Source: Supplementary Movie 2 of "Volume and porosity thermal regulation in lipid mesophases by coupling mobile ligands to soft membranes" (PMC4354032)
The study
No cells are filmed. The authors make giant unilamellar vesicles from the lipid DOPC and coat them with short DNA tethers, anchored in the membrane by cholesterol and free to diffuse on it. Half the tethers end in a sticky sequence a, half in its complement a′, so they can pair within one vesicle (loops) or between two vesicles (bridges). The authors study how temperature affects the shape and adhesion of these vesicles.

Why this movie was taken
It extends the work from pairs of vesicles to a network of many. Top: epifluorescence, greyscale; the DNA is stained with SYTO9, which fluoresces when bound to double-stranded DNA, so bright lines are DNA-coated membranes. SYTO9 itself gets dimmer as temperature rises. Scale bar 25 µm. Bottom: sample temperature against time, with a square marking the current frame; it goes from about 38 °C to about −4 °C and back over about 54 min (110 frames, about 0.5 min apart).

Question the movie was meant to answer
Does the arrangement of a vesicle network change with temperature, and if so how, and is any change reversible?

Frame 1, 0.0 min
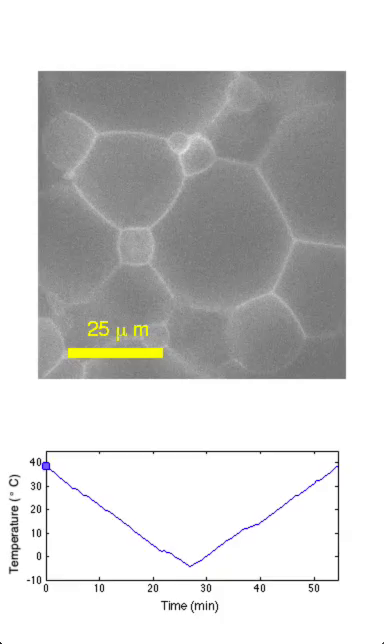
These are synthetic vesicles, not cells: each is a closed, fluid DOPC bilayer around a nearly fixed volume of water, carrying DNA tethers that diffuse on its surface through their cholesterol anchors. Because every vesicle carries both a and a′, a tether can pair with a partner on its own membrane (a loop) or on a neighbour (a bridge). Bridges pull neighbouring membranes together, and mobile tethers can gather where they touch. Spreading a contact, however, requires spare membrane, since a taut sphere cannot flatten without stretching.

Temperature acts on both sides of this balance. Cooling should stabilise DNA pairing, but lipid bilayers are known to shrink in area much more than water shrinks in volume, which would remove the spare membrane. The ramp tests which effect governs the network.

At about 38 °C the vesicles are packed like a foam: neighbours share long, nearly straight walls that meet at sharp corners, and a small vesicle wedged among larger ones is pressed almost square. They therefore probably have ample excess area and adhere strongly, with bridges surviving even when warm, although one frame cannot exclude some flattening by crowding. SYTO9 marks DNA along these shared walls, but its brightness cannot separate bridges from loops.

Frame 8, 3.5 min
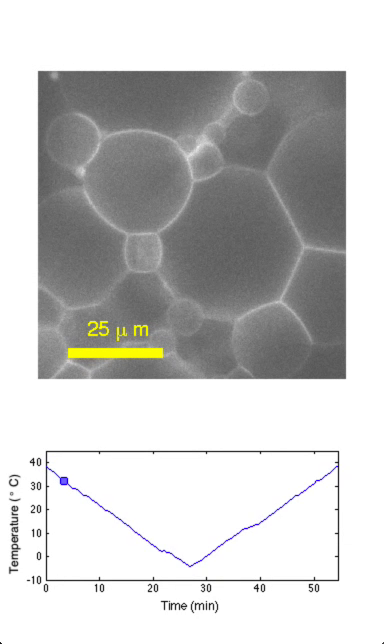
The vesicles are starting to round up as they cool from about 38 to 32 °C, most clearly the one above the square vesicle. Its straight sides bow outward and its corners soften progressively until it is nearly circular, while its contact with the small neighbour at its upper left shortens. Stronger DNA pairing alone should spread contacts, so this direction favours membrane shrinkage: DOPC typically loses a few tenths of a percent of its area per degree, so 6 °C could remove roughly 1–2% at nearly constant volume, a sizeable share of the area available for flattening.

The response is uneven. The large central vesicle keeps its straight walls on the far side, and the small one is still pressed square, its free sides only slightly bowed, so these probably retain more spare area. The network stays connected, so bridges evidently still hold. Brighter SYTO9 outlines partly reflect the cooler dye, and a small focus change may contribute to the apparent shapes.

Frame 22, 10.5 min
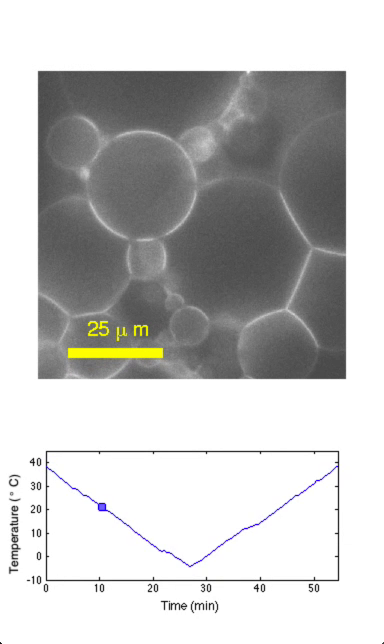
Cooling to about 21 °C is using up the spare area of the vesicle above the square one, turning it from a faceted foam cell into a taut sphere. Its height rises from about 27 to 29 µm while its width stays near 29 µm, and this rounding is essentially finished by 8 min (about 25 °C). Over the next 2.5 min the temperature falls another 4 °C, yet the outline stays a circle 28.9 µm across to within about 0.1 µm. A sphere of fixed volume has no slack left to give, so its bilayer is probably now being stretched as it tries to contract. Its outline carries on as a shallow arc across the contact with the square vesicle, whose own free sides bow into a barrel, which also suggests that the upper membrane is the tauter of the two.

Rounder vesicles keep their centres further apart, and the network spreads: the three-way junction to the right of the central vesicle moves outward by about 2 µm while the far-left vesicle barely moves, so simple drift does not explain it. The small vesicle wedged between the upper and central ones fades, probably leaving the focal plane as its neighbours rearrange.

The large vesicles on the right still share straight, bright walls, so bridges hold and some excess area remains there.

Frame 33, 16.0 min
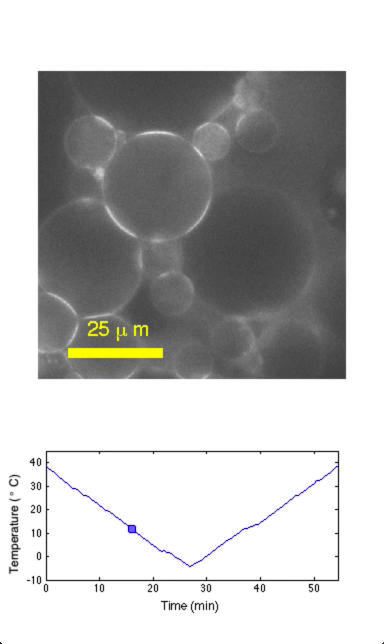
The upper vesicle is now held as a taut sphere: it cools from about 21 to 11.5 °C, yet its outline stays a circle 28.9 µm across to within about 0.1 µm. At a few tenths of a percent per degree, its DOPC should want roughly 3% less area over this interval. With no measurable loss of volume, that contraction is probably taken up as stretch, so tension should be rising instead of the shape changing.

Its SYTO9-bright contacts shorten along this unchanging circle, by roughly 40% at the top and 15–30% at the two lower sides, as the neighbours peel back. They stay curved into those neighbours, as expected if this vesicle has the higher pressure. The contacts grow from about three to four or five times as bright as its free membrane. Two overlapping membranes would give only about twofold, so mobile tethers are probably gathering there as bridges.

On the right, the wall between the central vesicle and its upper-right neighbour bends by 14 min from nearly straight to curved, bulging into the central vesicle, so that neighbour probably also becomes tauter. Both right-hand neighbours then disappear from view by 15.5 min, but other small vesicles sharpen and the square one fades at the same time, so a change of focal level explains this better than detachment or rupture. The upper vesicle, the small ones beside it and the central vesicle all slide sideways together by almost 4 µm, as in drift. No contact is seen to break.

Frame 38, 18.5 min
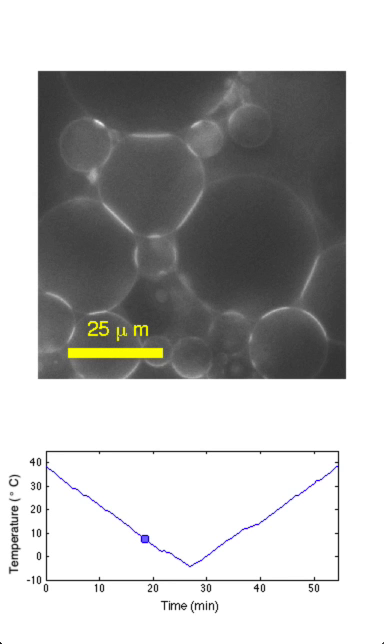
The upper vesicle suddenly loses its tension at about 10 °C, in the single half-minute before 17 min. A circle 28.9 µm across becomes a rounded triangle with straight, flat contacts, and its cross-section shrinks by about 12%. Refocusing is a poor explanation: some focal change occurs, but nearby vesicles look almost the same before and after, and at 15 min, near the same focal level, this vesicle was still a full circle. Stronger bridging alone could not flatten a taut sphere, which needs either more membrane or less volume.

Most likely the overstretched bilayer opened a pore, expelled some water and resealed. Such burst-and-reseal events are known in large vesicles cooled faster than water can permeate out (PMC11043355), and in osmotically tense vesicles the pores close within about a second (PMC4197780), too briefly to be caught here. The pore itself is not seen, so this remains an inference. With less volume to enclose, the vesicle has slack again, which bridges probably pull into flat contacts.

Further cooling to about 7 °C starts to spend this slack. From 17 to 18.5 min the flat top contact shortens from roughly 13 to 11 µm, the lower walls shorten less, and the corners soften. The vesicle stays joined to its neighbours throughout, so adhesion survived the event. A large right-hand neighbour sharpens again, so it had left focus and not the network.

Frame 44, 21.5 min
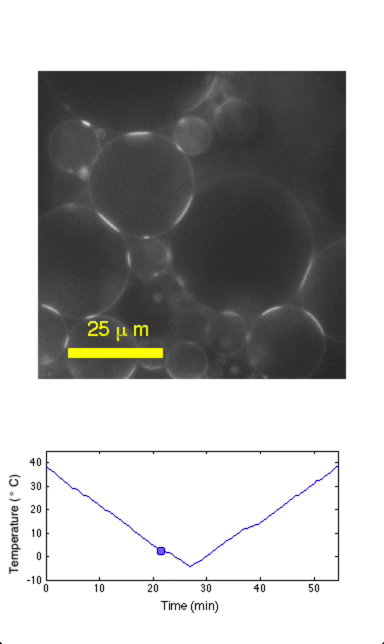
The vesicles are withdrawing membrane from their contacts on all sides as they cool from about 8 to 2 °C, so the foam is opening into a packing of near-spheres joined by small patches. The upper vesicle's top contact shrinks steadily from about 11 to 7 µm, its two lower walls from about 11–12 to 8–9 µm, and its contact with the square vesicle to little more than a spot. Its outline stays sharp, so defocus cannot explain this, which supports real rounding.

Water-filled gaps appear to be opening too: the SYTO9-bright cap on the lower-right vesicle splits into two arcs, one per large neighbour, with dim, apparently free membrane between them.

No contact clearly breaks, so bridges hold while shrinking bilayer area probably limits their extent. The contacts on the upper vesicle rise from about five to about ten times as bright as its free membrane. Two overlapping membranes would give only about twofold, so mobile tethers are probably leaving the free membrane and crowding into the shrinking patches as bridges, which cooling should favour. The darkening of the whole field, probably display scaling, affects contacts and free membrane alike, so it does not create this ratio, although widefield haze makes the figure approximate.

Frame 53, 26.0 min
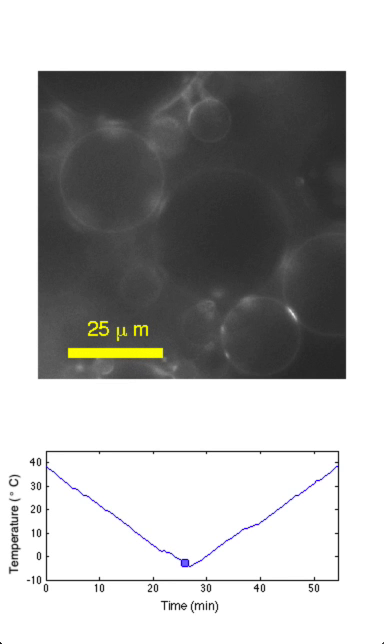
The vesicles keep losing contact area as they cool from about 2 to −3 °C, and the network is now close to a packing of adhesive spheres. DOPC is still fluid here, since its gel transition lies well below this range, so ordinary membrane contraction can continue. Until 24.5 min the upper vesicle stays sharp while its top and lower-left contacts shorten by roughly a fifth, and its outline is essentially circular.

The fading after 24.5 min is different. Within half a minute its contacts blur and the large lower-left neighbour disappears, while the small upper-left vesicle sharpens, so a change in relative depth is more likely than bridge rupture. Much of the visible cluster also shifts sideways by about 7 µm, which may be drift.

The best late evidence is on the right: the lower-right vesicle's contact with its far-right neighbour shrinks from about 8 to 4 µm yet remains crisp and SYTO9-bright. Bridges therefore probably still hold these nearly spherical vesicles together. Whether the blurred contacts survive cannot be judged.

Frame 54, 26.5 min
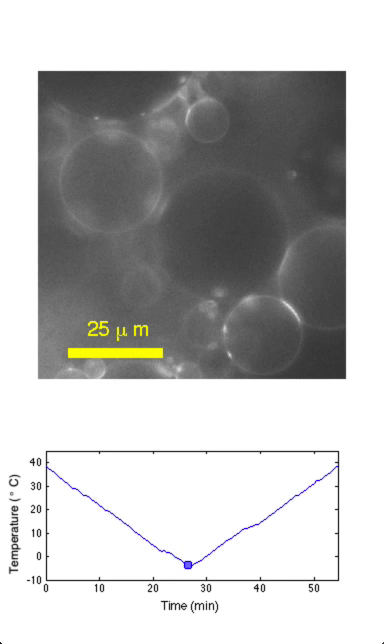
The network changes little as it cools by about another degree, to roughly −4 °C, close to the turning point. The upper vesicle stays circular at the same diameter, so it has probably spent most of its spare area, and a further degree should remove only a few tenths of a percent of membrane.

The far-right vesicle shifts by about 2 µm up and toward the central vesicle. Its SYTO9-bright contact with the lower-right vesicle lengthens from about 4 to 6–7 µm, and its blurred contact with the central vesicle becomes a crisp arc. Spreading against continued cooling is unlikely to come from new membrane area. More probably the pair has moved or tilted in depth, so the focal plane cuts these patches at a wider level. This weakens the 26 min note, where I took the shortening of that contact as the best late evidence for rounding. The contacts that can be resolved persist, so bridges probably hold near the coldest point.

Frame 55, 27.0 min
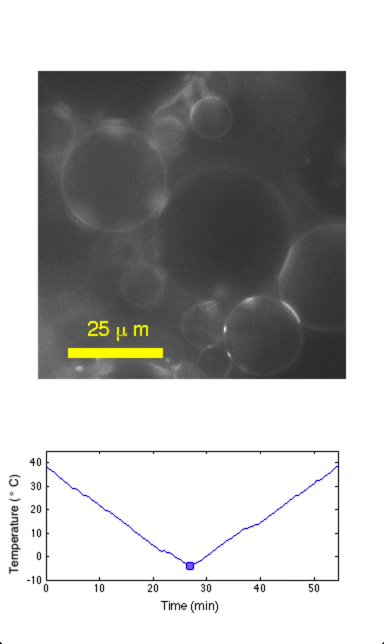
The network sits at its coldest point, about −4 °C, as near-spherical vesicles held together by small adhesive patches. Over this half minute, it mainly becomes easier to see rather than changing shape, because slightly deeper or shallower parts come into focus.

The clearest evidence is a trio at the lower right: two small vesicles, roughly 11 and 8 µm wide, sharpen beside the larger lower-right one. Both look nearly circular, and each pair meets only at a short SYTO9-bright patch, 1–2 µm long, with a water-filled gap between the three. The two patches on the larger vesicle were already visible at 26.5 min, so these contacts persisted. This fits bridges still holding while taut membranes leave little area for flattening.

The upper vesicle keeps its diameter, and hazy patches remain at its top and both lower sides. These are probably tilted contact discs outside the focal plane, so the contacts I could not judge at 26 min probably survive.

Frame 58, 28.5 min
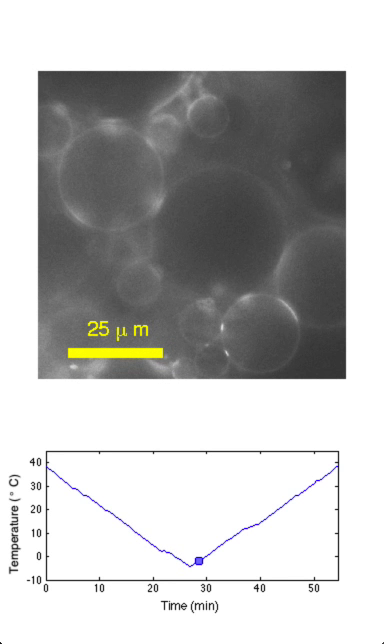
The network has begun to warm, from about −4 to −2 °C, but it still behaves as near-spheres held by small bridged patches, with no clear re-spreading yet. The upper vesicle stays circular at about 27 µm across. The lower-right vesicle keeps a 6–7 µm contact with its far-right neighbour and SYTO9-bright patches of only 1–2 µm with its two small ones. All shift together by just under 1 µm, as expected from drift.

The upper vesicle's two lower contacts become crisper, while the far-right vesicle's contact with the central one and the small trio blur. A tilt or depth change explains these opposite trends better than contacts growing on one side only.

Two degrees should return roughly half a percent of membrane area. Some of that may first relieve tension in stretched bilayers, and the rest is shared among several contacts. Reversibility is therefore still untested, but the persistent patches show that reversing the ramp has not disrupted adhesion.

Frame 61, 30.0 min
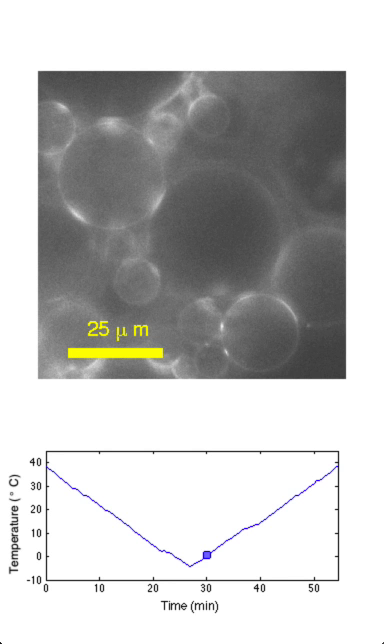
The network is still a packing of near-spheres held by small bridged patches as it warms from about −2 to just above 0 °C, and resolved contacts persist without clear re-spreading. The upper vesicle stays about 28 µm across and nearly circular. Its two lower contacts sharpen progressively and now look slightly flattened, but each still spans only about 7–8 µm, much as its hazy outline did at 28.5 min.

These patches brighten, but the whole field brightens by almost a fifth over the same interval, so part of the change is probably display scaling. The upper-left vesicle and the small round one below also sharpen, while the far-right vesicle blurs, continuing the relative depth change or tilt. Together these explain the brightening better than mobile tethers newly gathering in the contacts.

About two and a half degrees should return somewhat under 1% of membrane area. The faint flattening may be its first sign, with bridges ready to use any spare membrane, but reversal is not yet demonstrated.

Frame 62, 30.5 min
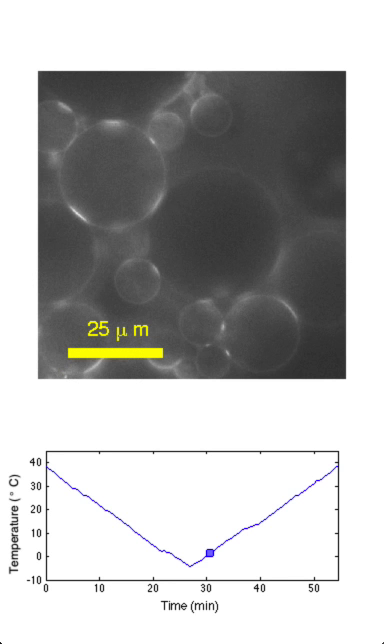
The network still behaves as near-spheres held by small bridged patches at about 1–2 °C, and most of this half-minute's change is vesicles coming into sharper focus. The upper vesicle stays about 28 µm across. Its lower-left contact becomes a crisp, straight line but spans only about 6–7 µm, no longer than its hazier outline before. The flattening I offered at 30 min as a possible first sign of re-spreading is therefore better explained as an existing adhesion disc now seen in focus.

The large lower-left neighbour, lost from view at 26 min, reappears on the far side of that contact, so it most likely neither ruptured nor detached, and its bridges probably held through the coldest point. The small round vesicle now shows a discrete SYTO9-bright patch, 3–4 µm long, facing the central vesicle, and all three patches of the lower-right trio can be seen. Adhesion has survived cooling, but about one degree returns too little membrane to test reversibility.

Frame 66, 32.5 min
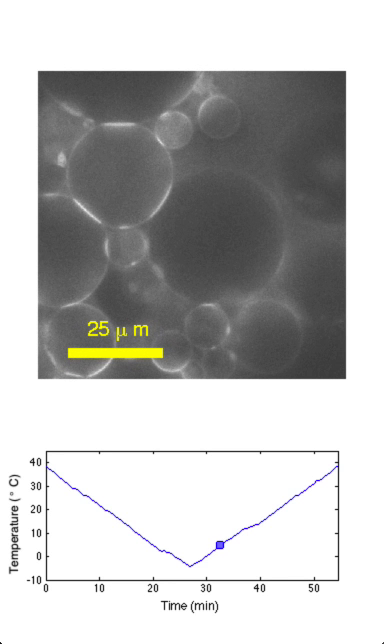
The vesicles are probably spreading their contacts again as the bilayers expand on warming from about 2 to 5 °C, the first good sign that the rounding is reversible. The upper vesicle's top contact lengthens stepwise from about 6 to 8–9 µm and its lower-left contact from about 6 to 10 µm, most of it while both lines are already sharp. Its lower-right contact also straightens and corners return, while its width stays near 28 µm. These lengths are close to those expected from the cooling leg at about 5 °C.

Roughly 1% of membrane area should have returned; surviving bridges can pull this slack into flat contacts, whereas weaker pairing on warming alone would shrink them.

The once-square vesicle returns to view, now rounded, with short SYTO9-bright patches toward its neighbours, so its adhesion probably persisted too. The focal level is still shifting, as the lower-right vesicle blurs, and may contribute by cutting the contact discs at wider levels.

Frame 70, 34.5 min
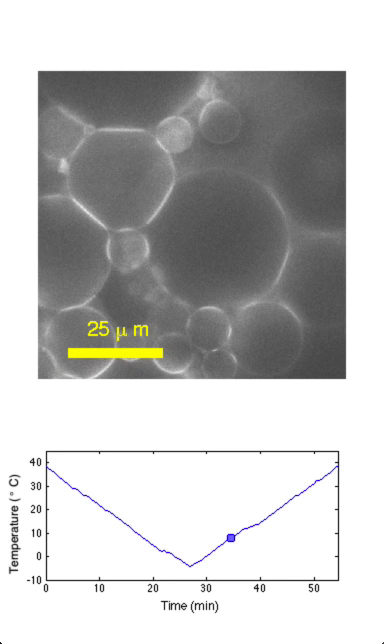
The vesicles are clearly re-spreading their contacts on warming from about 5 to 8 °C, which makes a focus effect a weaker explanation for the 32.5 min change. The upper vesicle's top contact lengthens steadily from about 8.5 to 12.5 µm, and its two lower walls from about 10–11 to 12–13.5 µm. Its height falls by about 1 µm while its width stays near 28 µm, so its body is deforming. These lengths are close to, or slightly above, those on cooling near 8 °C, supporting reversibility.

Three degrees should return nearly 1% of membrane area. Bridges probably use this slack to flatten contacts, without needing stronger DNA pairing. The once-square vesicle remains mostly rounded, with only modestly longer SYTO9-bright patches, so recovery is uneven.

On the right, the central vesicle's outer wall sharpens and a wall between its two large neighbours reappears. Focus probably contributes, but both neighbours lost at 16 min now seem to have survived in the network.

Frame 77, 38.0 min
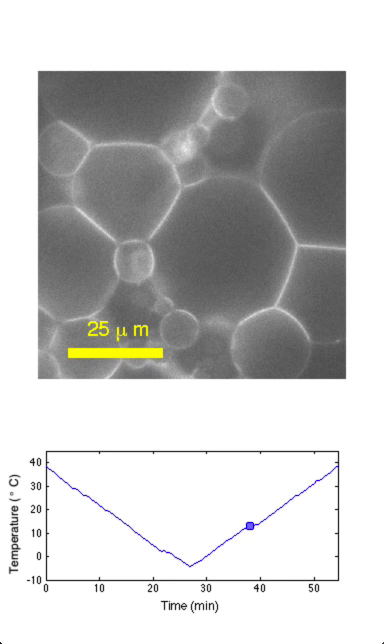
Warming from about 8 to 13 °C is rebuilding the foam: expanding bilayers should have returned roughly 1.5% of their area, and surviving DNA bridges probably draw it into flat contacts. The upper vesicle's top contact grows from about 12.5 to 17 µm and its lower-right wall from about 12.5 to 16 µm, sharpening its corners while its width stays near 28 µm. Most growth comes before 37 min; shapes then barely change as the temperature rises only about 1 °C, which suggests that contact size follows temperature.

Yet this is not the shape the vesicle had at 13 °C on cooling. At 15.5 min it was a taut circle with a cross-section about 15% larger, and now it is a slack polygon. This fits the volume it probably lost at 17 min, so its shape depends on its history as well as on temperature.

The central vesicle's rounded outer side becomes two straight walls meeting the wall between its right-hand neighbours at a sharp junction, which strengthens the case that both neighbours survived. Its upper-right wall bulged inward at about 16 °C on cooling but is straight now, so that neighbour may also have lost pressure, unseen. A depth change between 36 and 37 min, when the small trio is lost from view, probably exaggerates the straightening.

The once-square vesicle regains a flatter top and steeper sides, forming a barrel rather than a square.

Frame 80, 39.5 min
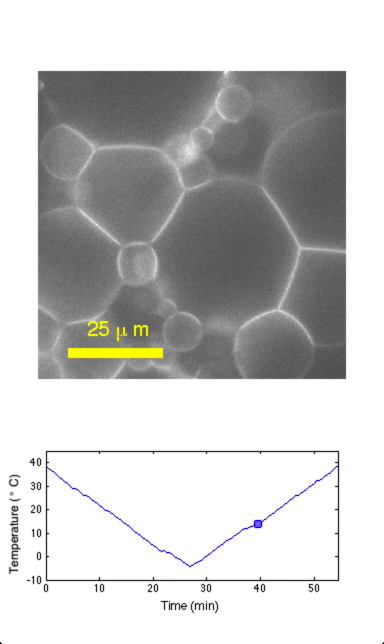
The network barely changes because warming has slowed: the temperature rises only about 1 °C, from 13 to 14 °C, and should return just a few tenths of a percent of membrane area. The upper vesicle's top contact stays near 18 µm and its lower-right wall near 16 µm. The central vesicle's two outer walls also keep their lengths and sharp junction. All the vesicles shift together by about 1 µm, as expected from drift.

This pause is informative. If contacts lagged behind temperature because bridges formed or tethers diffused slowly, they should have kept spreading. Instead they hold still, so the shapes probably stay close to a balance set by available membrane area, with DNA adhesion using whatever slack exists. The test is modest, since growth much below 1 µm would be hard to resolve.

The once-square vesicle remains a barrel, perhaps slightly squarer, so its recovery probably awaits further warming.

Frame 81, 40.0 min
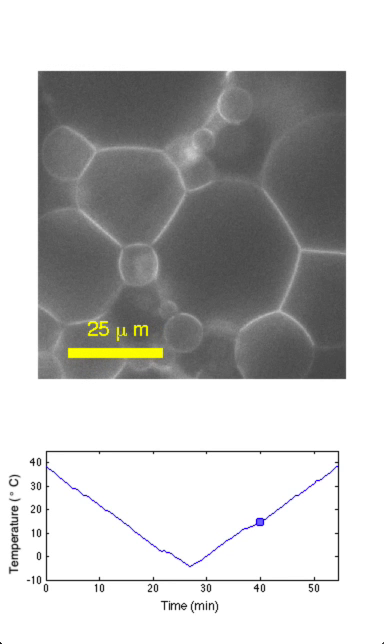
The foam barely changes as it warms by under 1 °C, to nearly 15 °C, which should return only about 0.2–0.3% of membrane area. The upper vesicle's top contact may gain up to 1 µm, reaching about 18 µm, because its right-hand corner shifts outward and sharpens while its left-hand corner stays put. Its two lower walls lengthen by less than 1 µm. The direction fits bridges pulling newly freed membrane into contacts, but the size is close to what I can resolve, and the hazy SYTO9 signal beside that corner also fades, which makes its edge easier to see.

The once-square vesicle keeps its width of about 10 µm and its barrel shape, so its free sides remain bowed. The central vesicle's outer walls and junction also hold. The outlines dim because the whole field dims by about an eighth in this one step, far too much for SYTO9 warming by under 1 °C and probably display scaling, so it does not indicate loss of bridges; no contact opens.

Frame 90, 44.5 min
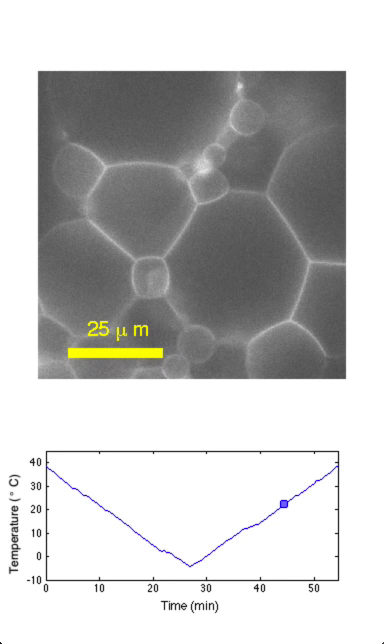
The vesicles are closing the foam further as warming from about 15 to 22 °C returns roughly 2% of their membrane area, which surviving bridges probably pull into flat walls. The central vesicle shows this best: its wall with the upper-right neighbour lengthens from about 18.5 to 20.5 µm, while its rounded, hazy top gradually straightens into a facet about 10 µm long with distinct corners. The small vesicle wedged beside that facet becomes more angular. The upper vesicle changes less, with its top and lower-left walls gaining about 1 µm and its lower-right wall holding near 16 µm.

The once-square vesicle is at last squarer: its base flattens and its lower corners sharpen, though its sides still bow slightly. A bright wall now runs from its lower-right corner, probably where the central vesicle meets a neighbour below. Some small vesicles fade or appear there, so focus contributes to that view, but the gradual straightening and lengthening elsewhere support real recovery. The shared 4 µm shift is mostly drift.

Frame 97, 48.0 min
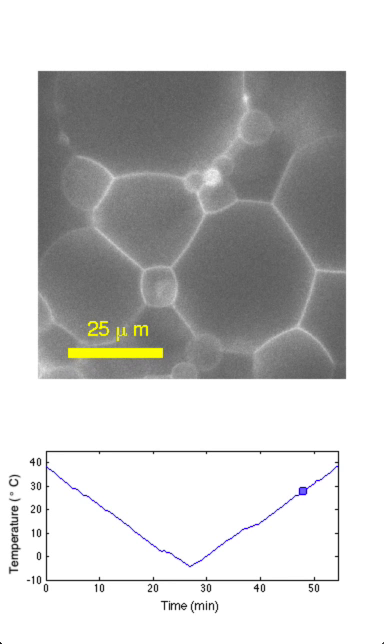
The foam is nearly closed in this plane. Warming from about 22 to 28 °C should return another 1.5–2% of membrane area, yet most established walls barely grow. The upper vesicle's lower-right wall gains perhaps 0.5 µm, close to what I can resolve, while its top and the central vesicle's upper-right wall stay near 19 and 21 µm. Unlike earlier in the warming, these walls already meet at sharp corners, so geometry probably limits their length. New area may instead enlarge contacts above or below focus, or loosen the membranes. Weaker DNA pairing could also limit spreading, but no contact visibly opens.

Bridges probably still pull slack into the looser edges. The central vesicle's lower-left wall and hazy base gradually become straight and crisp, and the upper-right neighbour's short wall lengthens from about 12 to 14–15 µm. Nearby small vesicles blur or sharpen, so a depth change may contribute. The once-square vesicle keeps its bowed sides, leaving recovery incomplete.

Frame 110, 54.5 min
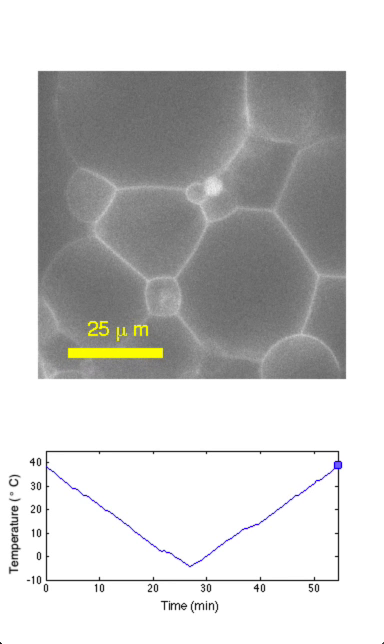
The network ends the cycle as a connected foam at about 38 °C, so the change in packing was largely reversible. The last 10–11 °C should return roughly 3% of membrane area, but most walls have little room to lengthen. The upper vesicle instead gradually flattens its arched top contact at almost unchanged length, about 19 µm, while its lower-left wall gains about 1–1.5 µm. It does not return exactly to its starting shape: its cross-section is about 8% smaller than at 0 min and its lower walls are straighter. It is therefore slacker at the same temperature, as expected if the volume it probably lost at 17 min has not come back. The once-square vesicle also stays a little bowed.

The lower-right vesicle goes the other way: in the final minute its pointed top becomes a round arc. Because other edges, including walls at the upper right, sharpen at the same time, a depth change probably explains most of it, though locally weaker pairing cannot be excluded.

No wall clearly opens despite the lower SYTO9 contrast expected when warm. Across the cycle, contacts shrink on cooling and spread on warming, except in the sudden slackening at 17 min, and this is opposite to what DNA pairing strength alone predicts. The balance of membrane area against enclosed volume therefore probably sets contact size, while bridges provide the adhesion.

